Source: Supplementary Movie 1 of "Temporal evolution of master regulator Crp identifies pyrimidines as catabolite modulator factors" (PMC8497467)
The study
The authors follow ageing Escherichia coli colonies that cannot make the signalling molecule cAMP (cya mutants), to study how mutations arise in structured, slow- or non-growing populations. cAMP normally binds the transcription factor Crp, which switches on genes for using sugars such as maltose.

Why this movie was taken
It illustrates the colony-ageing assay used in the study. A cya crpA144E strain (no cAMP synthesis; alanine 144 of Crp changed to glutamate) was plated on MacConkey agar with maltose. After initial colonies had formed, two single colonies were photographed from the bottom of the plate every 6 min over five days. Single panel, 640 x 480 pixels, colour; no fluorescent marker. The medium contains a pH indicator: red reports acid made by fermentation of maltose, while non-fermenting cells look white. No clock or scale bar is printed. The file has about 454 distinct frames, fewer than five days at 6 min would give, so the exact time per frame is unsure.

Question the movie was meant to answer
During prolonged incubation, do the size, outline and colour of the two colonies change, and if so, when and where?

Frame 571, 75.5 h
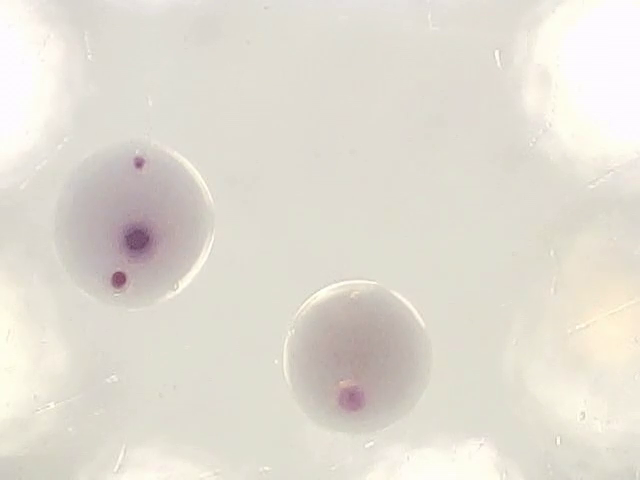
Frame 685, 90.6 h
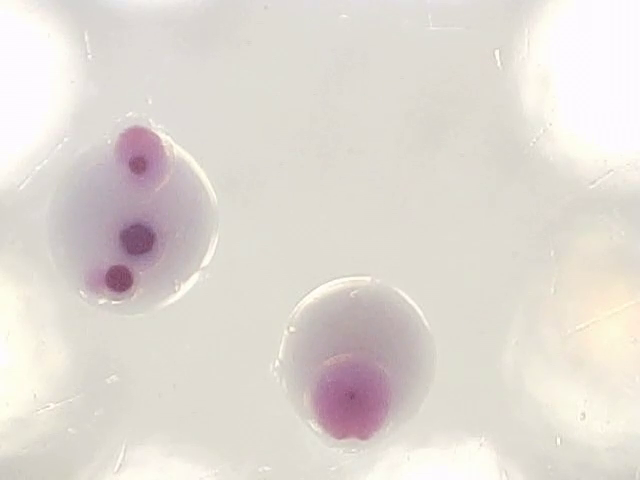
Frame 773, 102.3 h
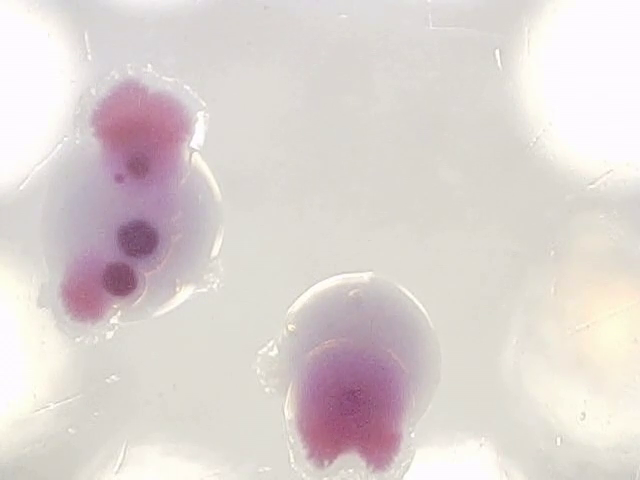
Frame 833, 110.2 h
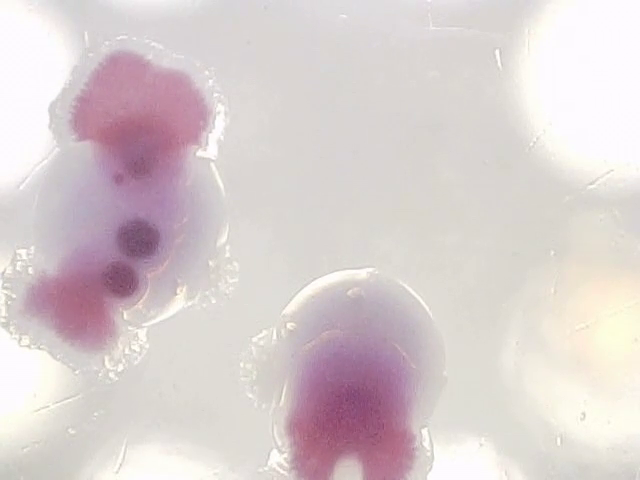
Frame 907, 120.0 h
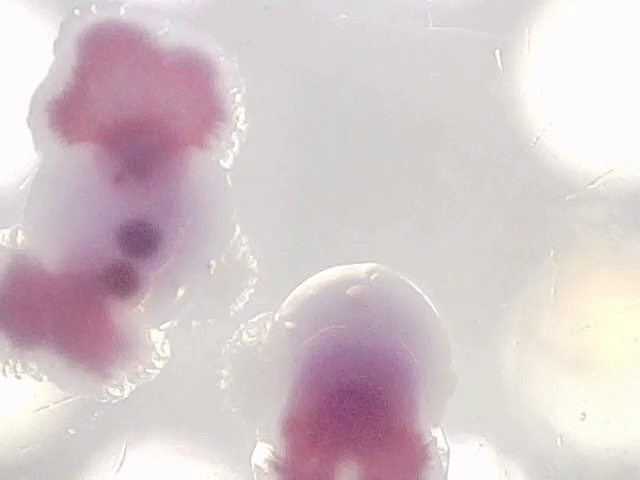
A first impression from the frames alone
Rough outgrowths that stay unreddened suggest a second way of winning in ageing colonies. Seen: each colony grows a rough, glassy outgrowth from about 83–85 h, away from any red focus. Both enlarge for about 35 h without reddening. This is longer than the roughly 10 h in which the upper fan's clear border is replaced by its red front. Inference: these may be mutants that use peptones or excreted products better rather than maltose, so the assay would miss them if only red papillae are counted. Weak fermenters, parental cells spreading on a wet or damaged patch, or a contaminant are alternatives.

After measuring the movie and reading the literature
White outgrowths spread without red acid signal
In one movie, each of two ageing E. coli colonies sends a thin, rough outgrowth across the agar that never turns red; what the cells are was not tested, but the same group has since described white, non-fermenting secondary colonies in this type of experiment, some of them mutants that use the amino acid serine.

What cannot be tested comes first: nobody picked or sequenced these cells, so mutation, food source and even strain identity remain inference. The sample is two colonies in one movie.

Seen: 2 of 2 colonies grow a rough, glassy outgrowth that never turns red. In the lower-right colony it appears at 82-84 h; in the upper-left one a rim notch at 83-85 h precedes material outside at 88-91 h (nominal times). At 98-112 h they advance at 1.3-2.3 px/h on six usable rays, against 0.26-0.76 px/h for plain rim. Clear edges of the upper-left colony's red lobes move at about 3.3-5 px/h. The lower-right red front, partly cut off, gave 1.0-2.0 px/h, so the outgrowths are not slower than every red lobe.

Is the missing red only delay? In three red lobes, red follows roughness by a median of 5.6-7.2 h. In the outgrowths 0 of 4466 and 0 of 1273 rough pixels redden, with 1300 and 1025 followed for over 15 h. Against this, 7, 147 and 126 rough pixels in the red-lobe regions also stay clear for over 15 h, and the outgrowths are thin. The lower-right outgrowth's red index creeps to 0.019, against 0.21-0.43 in red lobes; nearby diffusing colour could explain that. Delay alone is unlikely, very weak fermentation is not excluded.

My best reading, at about 45%, is white secondary growth, possibly mutants living on amino acids. The main rival, about 32%, is parental spreading after a rim break or shared plate change: both starts begin with a notch, fall within hours of each other, and one lies beside a pre-existing bright speck. No speck is visible at the other, and most of each rim stays smooth.

The source paper's passages describe only red or pink papillae, yet its Fig. 3a, in another strain, shows large pale growths beside red ones without comment. The idea itself is in print: a 2024 paper on the same system reports red and white secondary colonies, with white PsdaC mutants growing on L-serine. The 2016 paper reports rpoS as a hotspot and a crpA145E rpoS double mutant white on maltose. What is left as new is only the timing and appearance of two ungenotyped rim outgrowths. Re-spotting beside the parent and sequencing, including sdaC and rpoS, would decide.

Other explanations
1) Parental cells spreading locally after a rim break, wetting, an agar defect or a shared plate change (about 32%). For: rim notch first in both; near-simultaneous starts; glassy texture like the red lobes' clear borders; at LR a fixed bright speck at (275-276,361), present from frame 3, lies 6-7 px outside the rim when growth begins and is then engulfed. Against: first LR material is about 5-15 px from the speck; no speck seen at the UL site; the speck may lie in the plastic; most of the rim stays smooth.

2) Weak or slow fermenters, or a film too thin to show red (about 14%). For: thinness; LR index rises to 0.019. Against: clear borders of red lobes mostly redden in a median 5.6-7.2 h; LR lies 23-37 px from red, so diffusing colour could explain the rise.

3) The red clone travelling round the rim or over the top (about 5%). For: refracting arcs spread outward from the dark foci in UL, and some clear border beside red lobes never reddens. Against: the UL outgrowth starts separated from the lower-left fringe by intact rim.

4) Contaminant, fluid or condensate (about 4%). Cannot be excluded; attachment to the rim of both colonies argues against a chance contaminant.

Fermentation-driven 'swashing' (PMC12632270) needs fermentable sugar and soft agar: a poor fit to unreddened growth.

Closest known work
Nearest, PMC10882989 (opened): non-fermenting white secondary colonies appear with red ones on ageing cya colonies at 37 and 44 C; PsdaC mutants isolated as white colonies grow on L-serine. Same: system, white secondary growth, amino-acid route. Differs: plain cya parent, genotyped isolates, no time-lapse in the passages read. Left as new: only the timing and look of rim outgrowths in two crpA144E colonies, of unknown genotype.
PMC5431349 (opened): red papillae from ageing cya colonies; rpoS hotspot; crpA145E rpoS double mutant white on maltose.
PMC4183559 (opened): rpoB and rpoS mutants grow in ageing colonies on acetate; not MacConkey outgrowths.
PMC6722413 (opened): Bacillus subtilis mutants regrow on ageing colonies.
PMC12632270 (opened): propulsion-independent spreading that needs fermentable sugar.
PMC13162491 (opened; keyword passages gave only references). PMC6603298 and PMC6513619: abstracts only. PMC4135658 not available.

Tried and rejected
Agar-defect seeding at LR: left open, because first growth is offset from the speck and UL has no visible speck. The rim tracker in a check is noisy in early frames (it locks on the wrong edge at frame 3); only its late 6-7 px gap is used. Splice and drift artefacts rejected. Simple red delay made unlikely, not excluded, by the pixel lag test. Continuity with the lower-left red lobe at onset rejected by wide views. Contaminated or cut-off rays discarded. The reader's 'roughly 10 h' for the upper border is about 5-7 h.

